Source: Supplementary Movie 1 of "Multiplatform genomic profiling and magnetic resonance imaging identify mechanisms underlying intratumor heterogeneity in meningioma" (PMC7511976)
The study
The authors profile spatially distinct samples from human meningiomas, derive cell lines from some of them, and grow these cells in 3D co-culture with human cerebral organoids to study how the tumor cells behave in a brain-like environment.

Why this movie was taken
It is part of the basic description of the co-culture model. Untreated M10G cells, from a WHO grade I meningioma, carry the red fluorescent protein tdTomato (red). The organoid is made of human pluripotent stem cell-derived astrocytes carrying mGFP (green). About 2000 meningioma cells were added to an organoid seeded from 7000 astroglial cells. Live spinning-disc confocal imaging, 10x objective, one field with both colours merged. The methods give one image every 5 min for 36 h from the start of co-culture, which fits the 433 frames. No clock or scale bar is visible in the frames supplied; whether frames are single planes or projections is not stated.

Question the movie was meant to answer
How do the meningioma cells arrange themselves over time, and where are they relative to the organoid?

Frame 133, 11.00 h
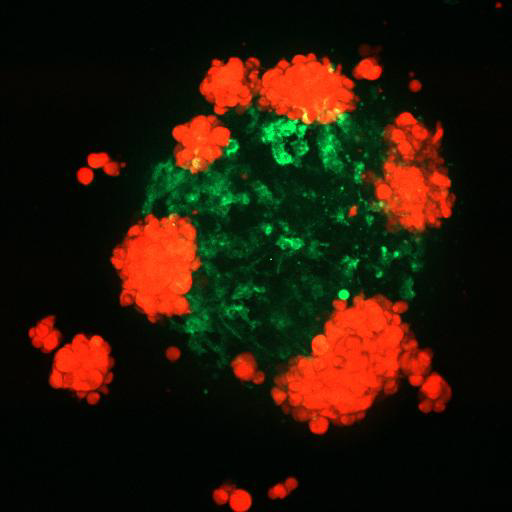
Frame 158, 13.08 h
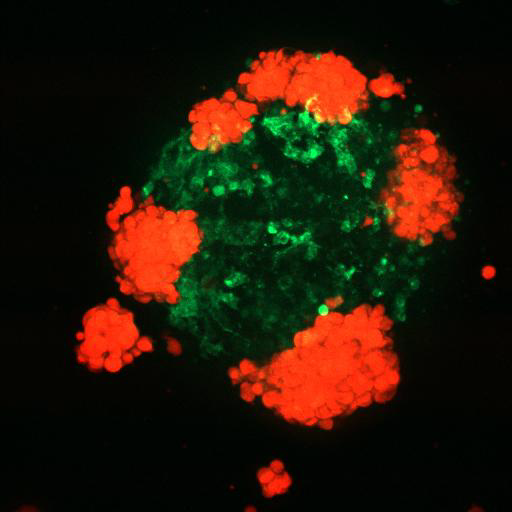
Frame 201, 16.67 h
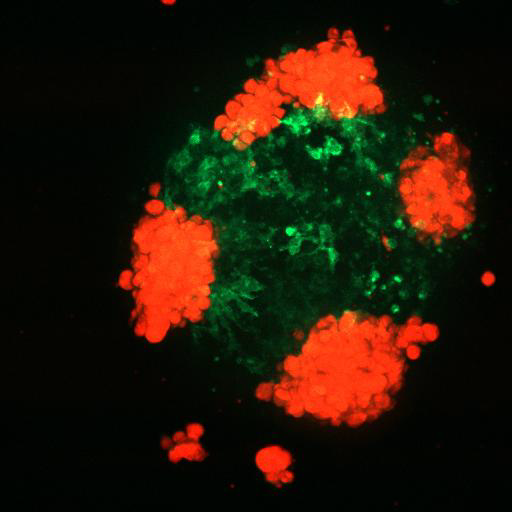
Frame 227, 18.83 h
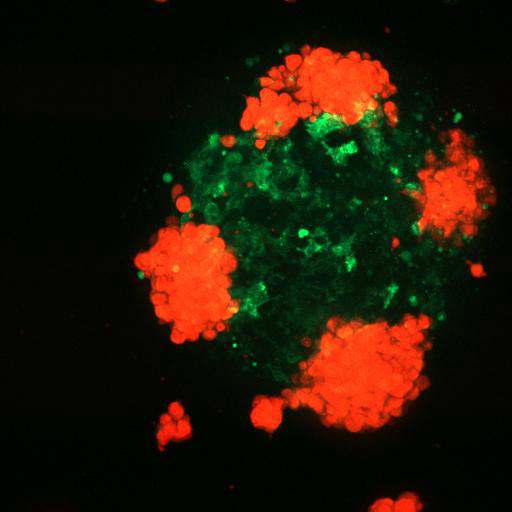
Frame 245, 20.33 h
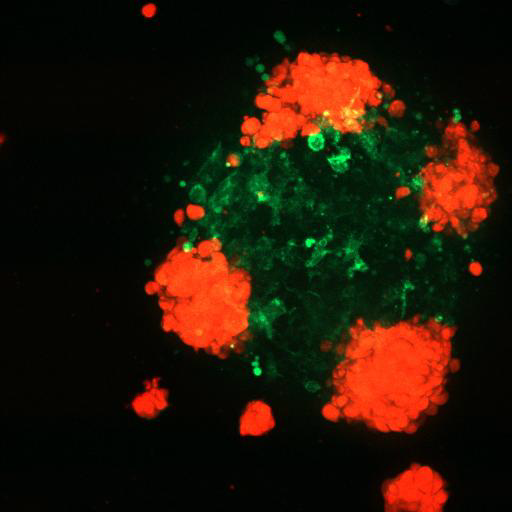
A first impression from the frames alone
A small tumor body persists over astroglia and later appears as a branched streak and a threaded cell. The frames show a small elongated tdTomato body in this zone from about 11 h, a thin branched streak at a similar place by about 24.8 h, and a round cell with a curved thread from about 31.8 h. It contrasts with the smooth rounded cells elsewhere. Inference: one or a few tumor cells may escape island cohesion and spread on or within astroglia. The same identity throughout is not established, and a fragment or membrane thread is possible. No progressive advance is seen.

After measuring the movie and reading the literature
One small tumor body leaves and becomes branched
In one movie, one small red body leaves a clump of benign meningioma cells, shifts a short way over the astrocyte ball as a compact oval for about 11 hours, then becomes a thin branched thread whose shape keeps changing; the round cell seen beside it later is a different body.

This is one body in one movie, and whether it is a living, nucleated cell could not be tested: there is no nuclear label, viability label or depth information. Of 11 isolated red objects followed for 3 h or more over the organoid, only this one became branched; in movie 2, 0 of 4 did. 

The first reader saw an oval red body at 11 h, a branched streak at 24.8 h and a round cell with a thread at 31.8 h. Frame tracking shows that the first two are one body and the round cell is another.

The body is a small round object on the edge of the right-hand mound and steps off intact at about 10.3 h, beside an astroglial process. It can be followed to the end of the movie, 25.7 h later, by image strips where the automatic track fails. For 11 h it is compact, with under half the area of the lone round cell nearby. It shifts 26-39 px against the green tissue around it, roughly 45-65 um, whichever of 12 settings is used. Crawling and being carried look the same in this test. At 21.3-22.4 h it becomes a thin beaded thread with two or three arms that rearrange by eye between frames, though a mask-overlap measure gave no clear support. After that it hardly moves against the tissue (5-17 px).

Red signal falls, which counts against a healthy cell: relative to the round cell it is 0.40 at first, 0.30 just before the change and 0.21-0.26 after. Most of the material stays in the thread, but some is lost or dimmed. No bulge clearly marks a nucleus.

The round cell appears at 12.25 h in dark medium outside the organoid. The thread overlaps it only from about 31.5 h; a join cannot be told from overlap.

The simplest reading is a small meningioma cell that left its mound and spread on or among superficial astroglia, as this line spreads in flat culture (Fig. 5a). I give this 45%. A fragment without nucleus, or a dying cell handled by astroglia, get 25% each. Invasion is not shown.

The paper describes spheres at the organoid surface and no single cells leaving them; its panels are too coarse to show the thread, and the supplement text has no co-culture imaging. Round-to-spindle change of single cells is reported for glioblastoma in brain organoids (PMC11887666). What remains is one example from a grade I meningioma line. A z-stack with a nuclear dye would decide between the readings.

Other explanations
(a) Anucleate fragment (cytoplast or large vesicle): for, small, low red signal, no resolved nucleus; against, no pinching seen, and a spread nucleus near 8 um cannot be excluded at 10x; about 25%. (b) Dying cell or debris pulled on or taken up by an astroglial cell: for, red falls nearly by half relative to B, green bodies abut it at frames 186-285, beading; against, no lasting green shell, the yellow overlap at 190-201 is transient, it persists to the end; about 25%. (c) Other, including focus change as part of the dimming: about 5%; focus alone cannot make the arms rearrange. Excluded: unrelated bodies drifting through, for oval to thread; but this is correct for round cell B. Excluded as origin: a thread put out by B, since the thread existed about 10 h before overlap. A bridge to B after 31.5 h cannot be told from overlap.

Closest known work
Nearest opened: PMC11887666, glioblastoma tumoroid with cerebral organoid, time lapse: single amoeboid cells, mesenchymal cells going from round to elongated spindle, and tumor microtubes. Same: a single tumor cell beside a human brain organoid goes from round to elongated. Differs: glioblastoma with invasion; here one body from a grade I meningioma line, branched and beaded, with no advance and no proof that it is a living cell. What is left as new is only this one meningioma example. PMC12341899 opened: enucleated amoebae migrate and enucleated fibroblasts are cited; bears only on the fragment rival. Seen in search, not opened: PMC10795458, PMC10214266 (meningioma organoids); PMC9592609, PMC7667883 (astrocytes clear debris). Search covers titles and abstracts only.

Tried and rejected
Rejected: one identity for oval, streak and round cell (B comes from the medium); thread grown from B; duplicate frames. Withdrawn: my first claim that red was largely conserved through the change; the matched A/B ratio shows 20-30% loss. Not used: skeleton end counts and early areas in a check, which included neighboring pixels; flow around B, inconsistent between lags. Mask overlap gave no clear support for extra remodelling. A tether to B was not testable, as both move with the organoid.

